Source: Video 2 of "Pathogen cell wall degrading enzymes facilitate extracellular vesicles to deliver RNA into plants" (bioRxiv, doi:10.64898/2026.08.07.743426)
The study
The authors collect vesicles (BcEVs) carrying small RNAs from fungal liquid culture, apply them to Arabidopsis thaliana leaves, and study how vesicle cargo gets past the plant surface and cell wall. "Crude" BcEVs are the ultracentrifugation pellet, which may also contain co-precipitated soluble proteins.

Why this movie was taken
It follows a leaf of a transgenic GFP switch-on reporter line (Col-0 background) after a 10 µl drop of crude BcEVs was placed at the leaf edge near a hydathode (label: "Crude BcEVs on hydathode"). In this line the RNA endonuclease Csy4 keeps GFP off; GFP is designed to switch on where fungal small RNAs (Bc-sRNA3.1/3.2) silence Csy4. Green is the GFP channel. Fluorescence time-lapse on a Leica Thunder imager; single panel, no control leaf shown. Printed clock 00:00 to 36:00, read as hours:minutes; imaging interval for this movie not stated (20 to 60 min in the methods). No scale bar visible in the frames supplied.

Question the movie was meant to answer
Does green signal in the leaf change after vesicles are applied near a hydathode, and if so, where and when?

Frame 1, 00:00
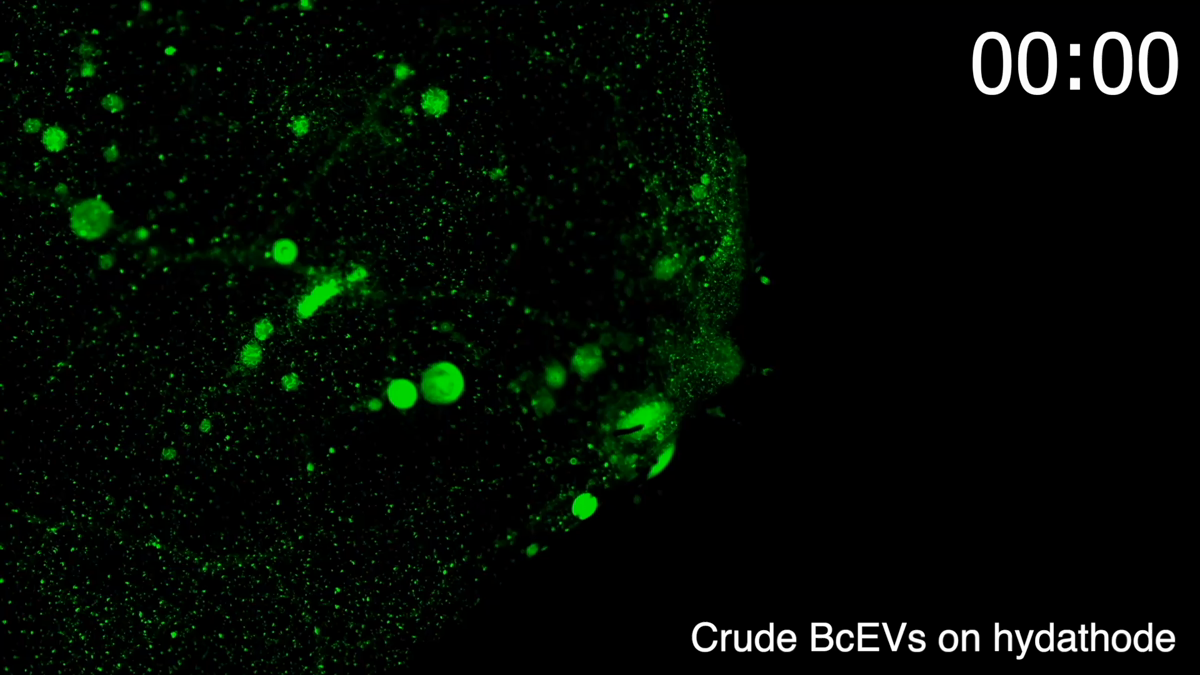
The subject is an Arabidopsis leaf margin, where the cuticle and cell walls stand between the applied vesicles and the living cytoplasm. A hydathode is a natural gap in that barrier: water pores, modified stomata that generally cannot close tightly, open onto loosely packed epithem cells fed by xylem endings. It normally releases guttation fluid, and some pathogens are known to use it as a way in.

The reporter tests whether fungal small RNA reaches the cytoplasm and works there. Plant cells make Csy4, which keeps GFP off, presumably by cleaving its transcript. If Bc-sRNA3.1/3.2 enter a cell and silence Csy4, probably through plant Argonaute, GFP can accumulate once existing Csy4 decays. That should take hours, so the response would lag behind uptake.

At 00:00 the leaf is at baseline, but it is not dark. The blunt marginal tooth, probably the hydathode, glows weakly, faint lines suggest veins, and fine puncta dot the blade. The brightest signal comes from scattered round bodies and patches beside the tooth. These are too early to be read as vesicle-induced GFP; surface deposits or droplets, autofluorescence and leaky reporter expression are all possible. Switch-on would have to appear as new signal within leaf cells, and with no control leaf shown, even that would not by itself prove small-RNA delivery.

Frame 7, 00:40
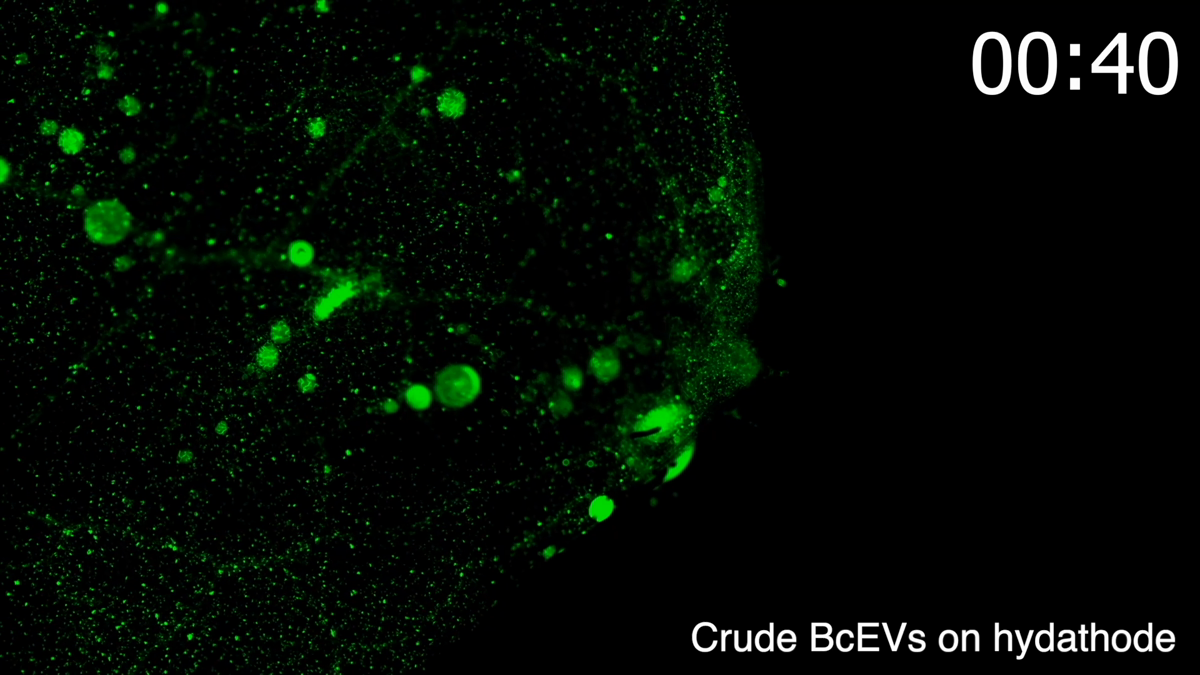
No leaf cells have visibly switched on GFP by 00:40: the hydathode tooth keeps its weak glow, the vein traces remain faint, and no new cell-shaped signal appears in the blade. This fits the expected lag, because even if small RNA had already entered, cells would still need to lose Csy4 and then make and fold GFP. It therefore cannot tell us whether uptake has begun.

The main change is a loss of signal. The largest round body inward from the tooth dims gradually, leaving a brighter crescent at its rim, and its neighbour fades slightly. These bodies move with the leaf as the whole blade shifts outward, so they are probably attached to it or lie within it. Fading is opposite to reporter activation. Drying of surface droplets, bleaching or a small focus change could each explain it, and the frames do not separate them.

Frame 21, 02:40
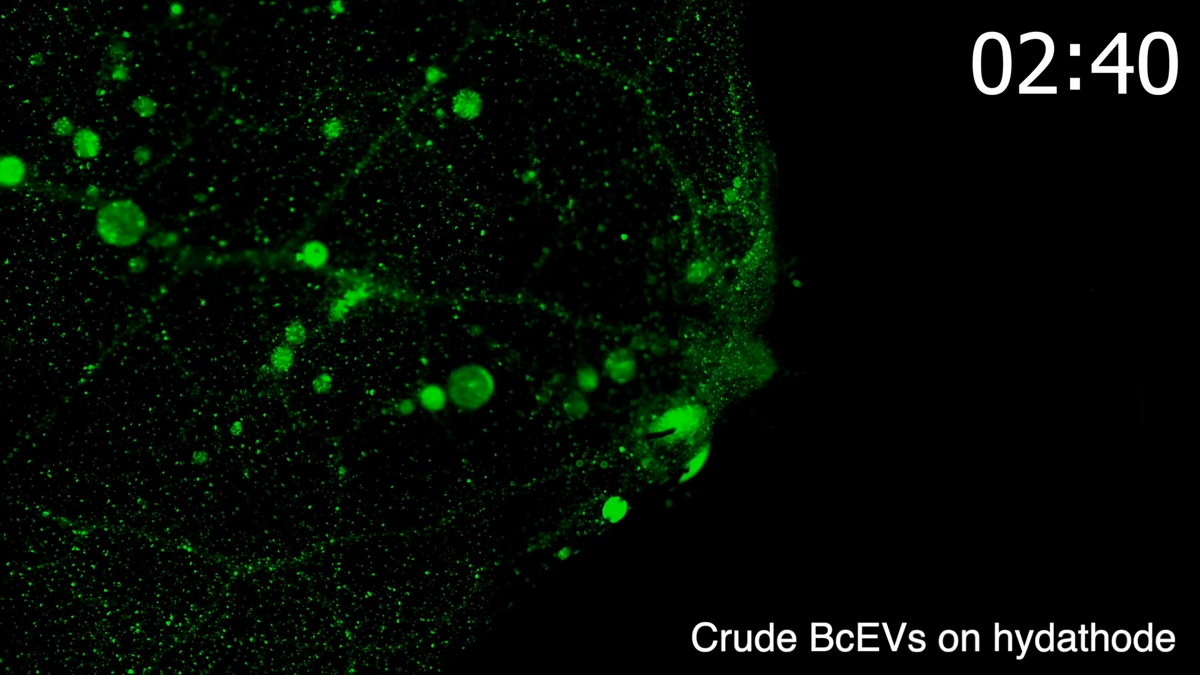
The leaf's vein network is becoming slightly clearer, and the hydathode brightens a little without a clear switch-on. Between 00:40 and 02:40 the vein running inward from the tooth, its side branch and a loop near the margin gradually emerge from the background, while the tooth and the margin beside it gain about one-seventh and the tissue just inward of the tooth somewhat more.

Cells along the veins could be starting to accumulate GFP, and because xylem ends at the hydathode, the vasculature is a plausible place for an early response. However, veins well away from the tooth also sharpen slightly, with no visible front spreading from it, and under three hours is early for Csy4 to decay and GFP to build up. In the study's whole-leaf movie, teeth and veins already glow at time zero, so leaky expression or autofluorescent, lignified xylem coming into focus would look similar.

Focus or surface drying is a real concern: over the same period the elongated patch at the vein junction dims and breaks up, and the ring-like body beside it fills in. Reporter activation therefore remains unproven; continued brightening of the tooth or of vein-associated cells would strengthen it.

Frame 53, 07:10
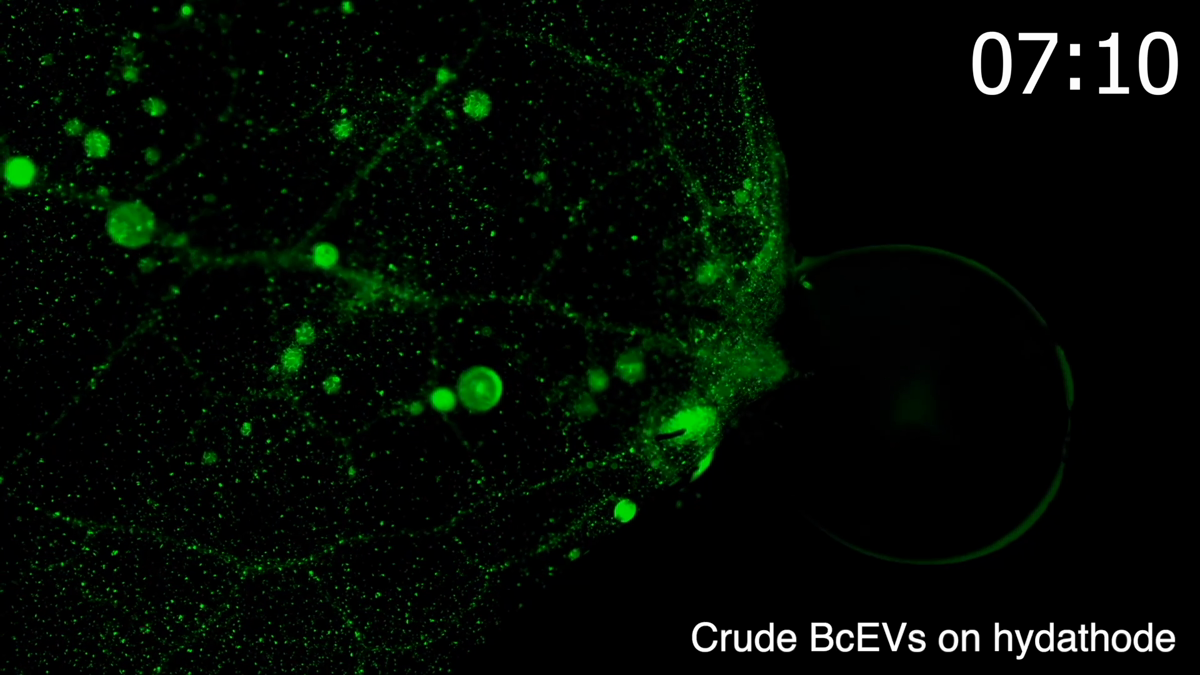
Liquid at the hydathode is being lost while the tooth gains a modest, gradual and diffuse glow. A rounded drop touching the tooth becomes visible from about 04:10; its outer edge then retreats toward the leaf as its rim brightens. This is probably the applied vesicle drop evaporating, with some uptake by the leaf possible. Shrinkage would concentrate its contents, although the brighter rim could also be light refracted at a changing surface. A growing guttation drop would expand instead.

The tooth brightens by about a fifth from 02:40, to roughly 1.4 times its starting level, and the zone just inward of it by about a third. The gain is a haze rather than sharper grain, so better focus alone does not explain it. Seven hours is plausible for Csy4 loss and early GFP accumulation in epithem or neighbouring mesophyll, but fluorescent crude material soaking through the water pores would look the same.

Veins farther in become slightly more continuous to about 05:00 and then stop gaining, while specks across the outer blade begin to fade, probably as that part of the leaf drifts from focus. The vein-junction patch becomes more diffuse and the marginal crescent shrinks, consistent with drying or redistribution of surface material rather than GFP switch-on.

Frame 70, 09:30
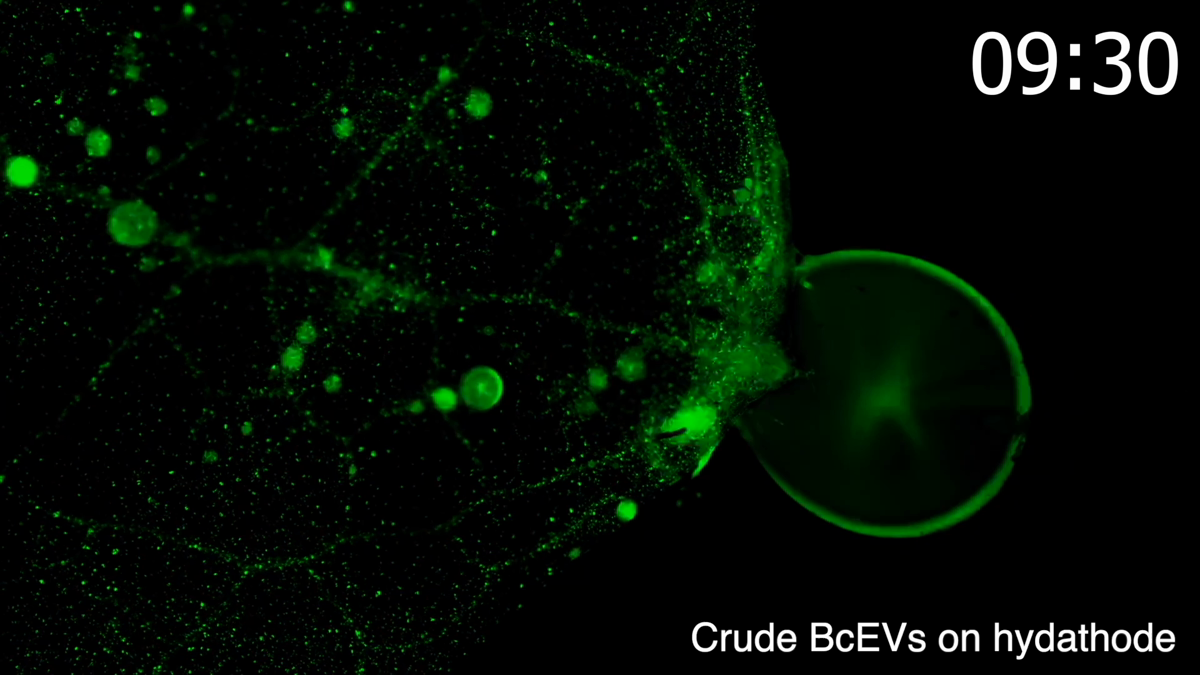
The hydathode keeps gaining a diffuse glow while the applied drop shrinks against it. The tooth brightens by nearly a fifth from 07:10 and the zone just inward of it by about a third, as its grain smooths; this is the first sustained change inside the leaf outline. Epithem or mesophyll cells accumulating GFP could do this, but so could fluorescent liquid entering through the water pores, or glare from the drop near the tip.

The drop's outer edge draws steadily toward the leaf as its rim, interior and star-shaped centre brighten. Because the drop lies outside the leaf and contains no reporter cells, this cannot be read as GFP activation. Evaporation probably concentrates fluorescent material from the crude pellet. However, the rim brightens more than a diameter loss of roughly one-tenth would readily explain, so changing refraction probably contributes, especially to the central star. Liquid stays in contact with the water pores, possibly with a more concentrated vesicle dose, though uptake itself remains unseen.

Deeper in the blade, thin veins and surface specks fade together, which suggests focus or leaf tilt rather than GFP loss. The overall illumination has therefore not simply risen. A round body on the main vein collapses to a faint spot by about 09:00, favouring a drying droplet over a GFP-expressing cell.

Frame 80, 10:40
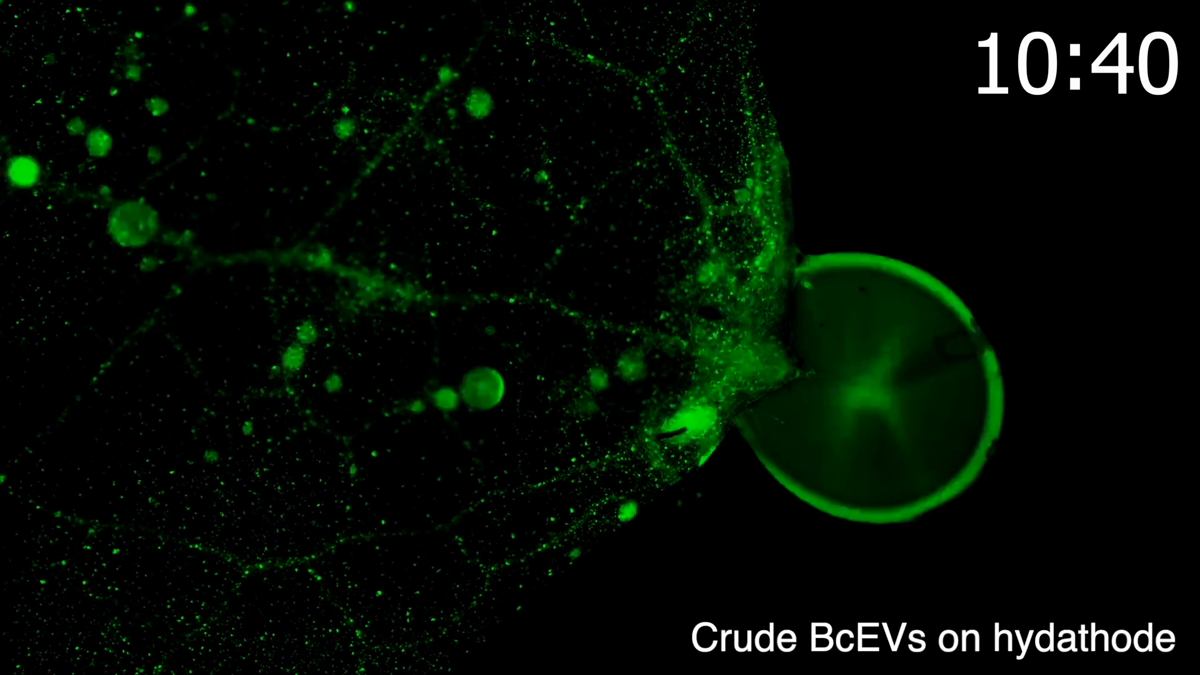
The hydathode's diffuse glow edges up again, by about 7%, while the applied drop keeps losing liquid with its attachment to the margin unchanged. The drop's free edge retreats steadily and its height falls by about 6%, so the water pores probably stay wet while the far side withdraws.

The rim thickens, and the rim and interior brighten steadily. Evaporation could concentrate fluorescent crude-pellet material and sweep some of it to the edge, but if the drop shrinks roughly in proportion it has lost only about a sixth of its volume, so changing refraction probably contributes too. A dark, weakly fluorescent inclusion moves along the outer edge, suggesting that the liquid is still mobile rather than dried or gelled. That would allow vesicles to keep reaching the pores, though no entry is visible.

At almost eleven hours the tooth is about 1.8 times as bright as at the start, and the glow reaches the tissue just behind it. The timing suits reporter activation, but soaking of fluorescent liquid into the epithem space fits equally well. Specks and thin veins farther in keep fading, so this gain is local to the tooth and margin.

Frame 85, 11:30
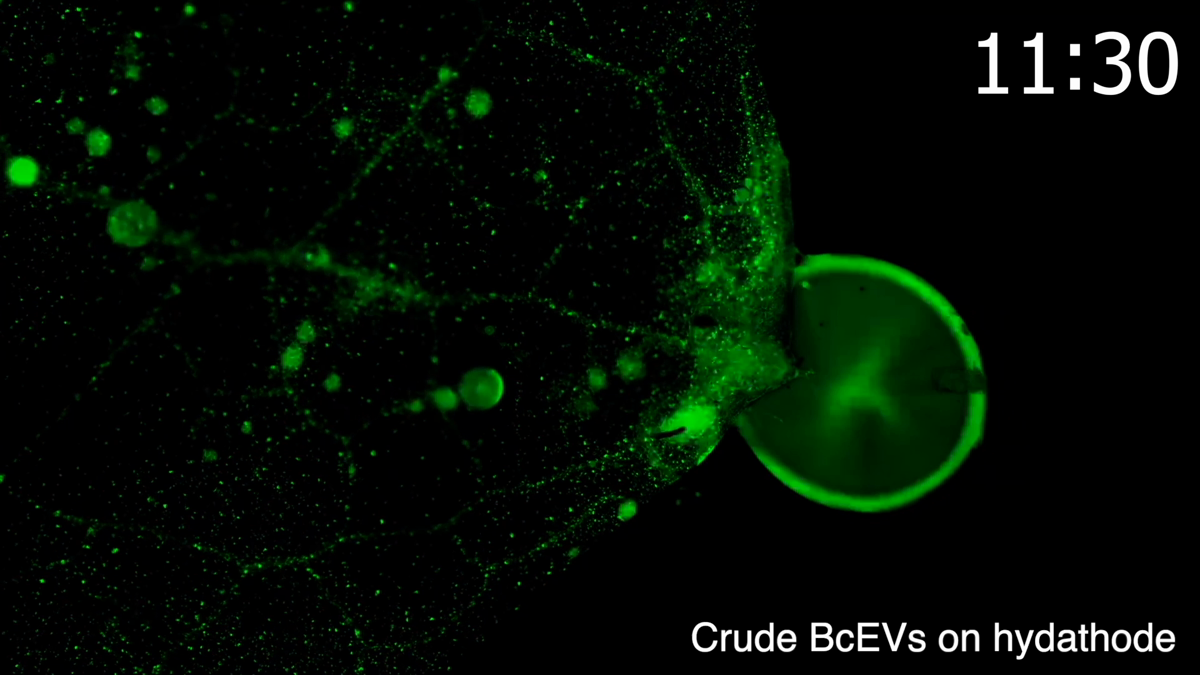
The hydathode continues its slow gain, another 7% or so, while the applied drop keeps losing liquid beside it. The drop's contact with the margin stays fixed as the free edge retreats and its height falls by another 5% or so. That would be roughly 14% of its volume if it shrank in proportion, so evaporation, perhaps with some uptake, continues to concentrate whatever remains in solution around the water pores.

The dark inclusion shifts along the outer edge mainly between 11:00 and 11:10, then stays put, so the liquid was still mobile then, but this does not show steady flow. A dark radial band swings with the inclusion, as a shadow would. This strengthens the view that the drop's star pattern is at least partly optical rather than a map of vesicle concentration.

The tooth and adjoining margin are now nearly twice as bright as at the start, and the rise is too smooth to be a single focus jump. The margin beyond the drop's contact brightens too, so reflected light from the drop is not the whole cause. Accumulating GFP and slow soaking of crude liquid along the margin both remain possible, since no cell outlines are resolved.

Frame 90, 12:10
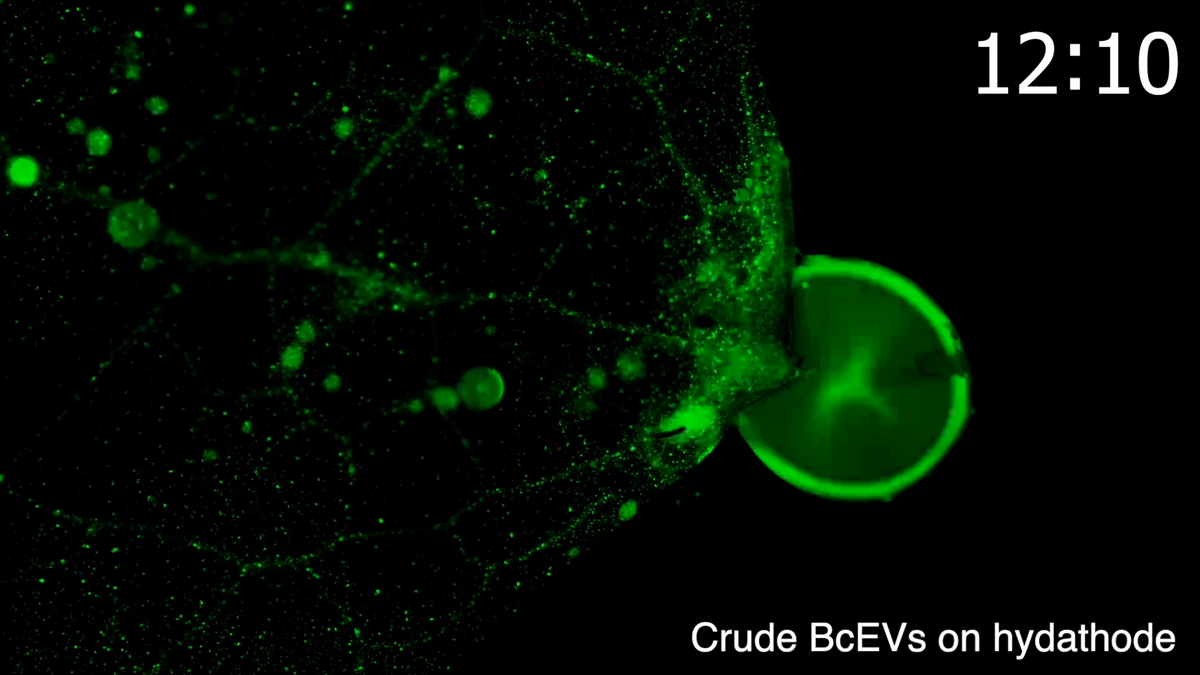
The hydathode's gradual glow rises a little further, to about twice its starting level, as the applied drop withdraws toward it. The drop stays attached to the margin on both sides of the tooth while its free edge retreats and its height falls by another 5–6%, now in 40 minutes rather than 50. A modest speed-up like this fits evaporation, because a smaller drop has more surface for its volume, but the difference is close to measurement error and does not exclude some uptake.

The rim and interior brighten slightly, consistent with further concentration plus refraction. The dark inclusion moves inward with the retreating surface, and tiny bumps appear on the outer edge by 12:00. Crude-pellet material is possibly gathering at the air-liquid surface, where it would be held away from the pores.

The adjoining margin gains nearly a tenth, slightly more than the tooth. A doubling over twelve hours is consistent with slow GFP accumulation in wetted cells, although dye-like spread of crude material would follow the same course. The inner veins show no matching gain, so whatever is changing still sits close to the wet margin.

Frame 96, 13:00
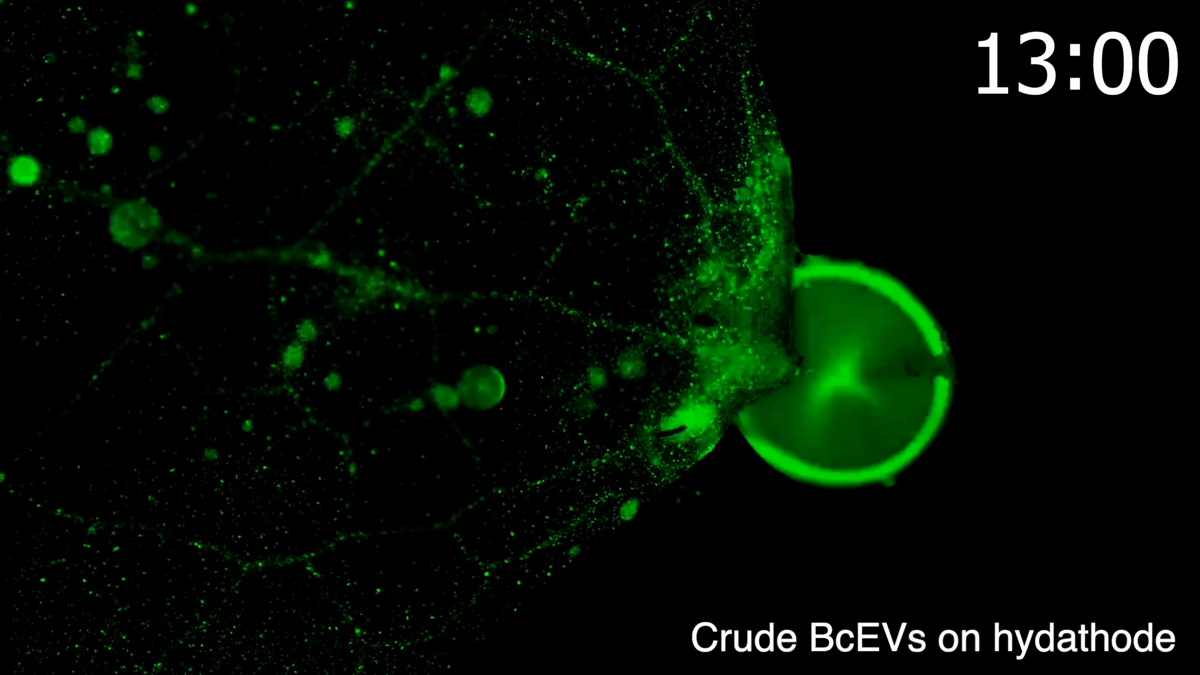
The applied drop continues to lose liquid at the hydathode, and the tooth and margin brighten by a further 5–7%. The drop remains attached on both sides of the tooth as its free edge retreats and its height falls by about 6% in 50 minutes, close to the pace seen at 12:10. Near-steady shrinkage fits evaporation, although slow uptake could contribute.

The drop's brightness rises overall, consistent with concentration plus refraction. The dark inclusion and a small bump travel inward with the outer edge, supporting the idea that some material is held at the air-liquid surface.

The glow is now about twice its starting level at the tooth and spreads a little farther into the blade behind it, while specks and thin veins beyond keep fading. Wet water pores bypass the cuticle, but epithem cells still have walls, whose pores are generally thought to be narrower than intact vesicles. A slow, local and progressive rise is what passage through those walls followed by Csy4 loss would give. It is also what fluorescent liquid soaking through the intercellular spaces would give, and the movie cannot yet separate these.

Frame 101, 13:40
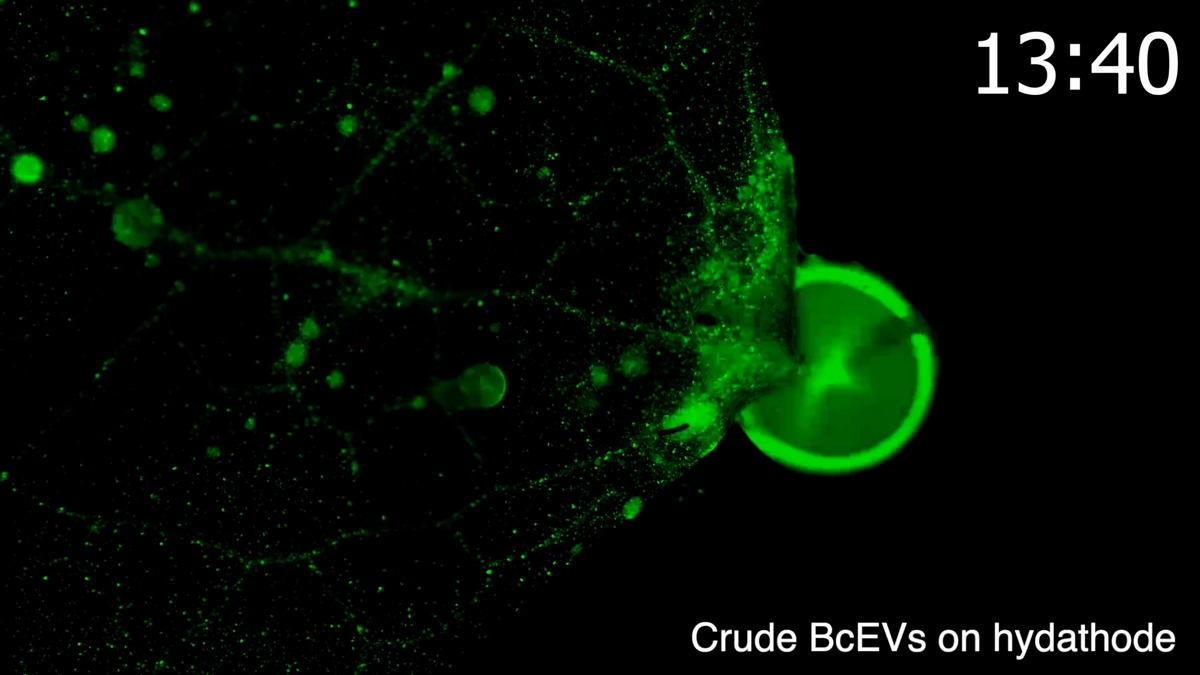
The applied drop is losing liquid somewhat faster at the hydathode, whose tooth brightens by another 6% while the margin beside it pauses. While the drop stays attached beside the tooth, its height falls by roughly 7% in 40 minutes. That would be about a fifth of its volume if it shrank in proportion, and fits evaporation from a smaller drop, with uptake still possible.

The dark inclusion stays near the outermost point until 13:30, then shifts along the edge by 13:40, and the shadow-like band swings with it. The drop surface therefore remains mobile, and material probably stays trapped there until shrinkage or local flow dislodges it.

Inward on the blade, the small body beside the larger round one abruptly spreads into a faint smear by 13:10. This suggests a surface droplet collapsing and wetting the cuticle rather than a cell losing GFP. Such bodies are therefore poor evidence of reporter activity. The diffuse glow of the tooth, now more than twice its starting level, is a better candidate, though the brightening drop against it could add some scattered light.

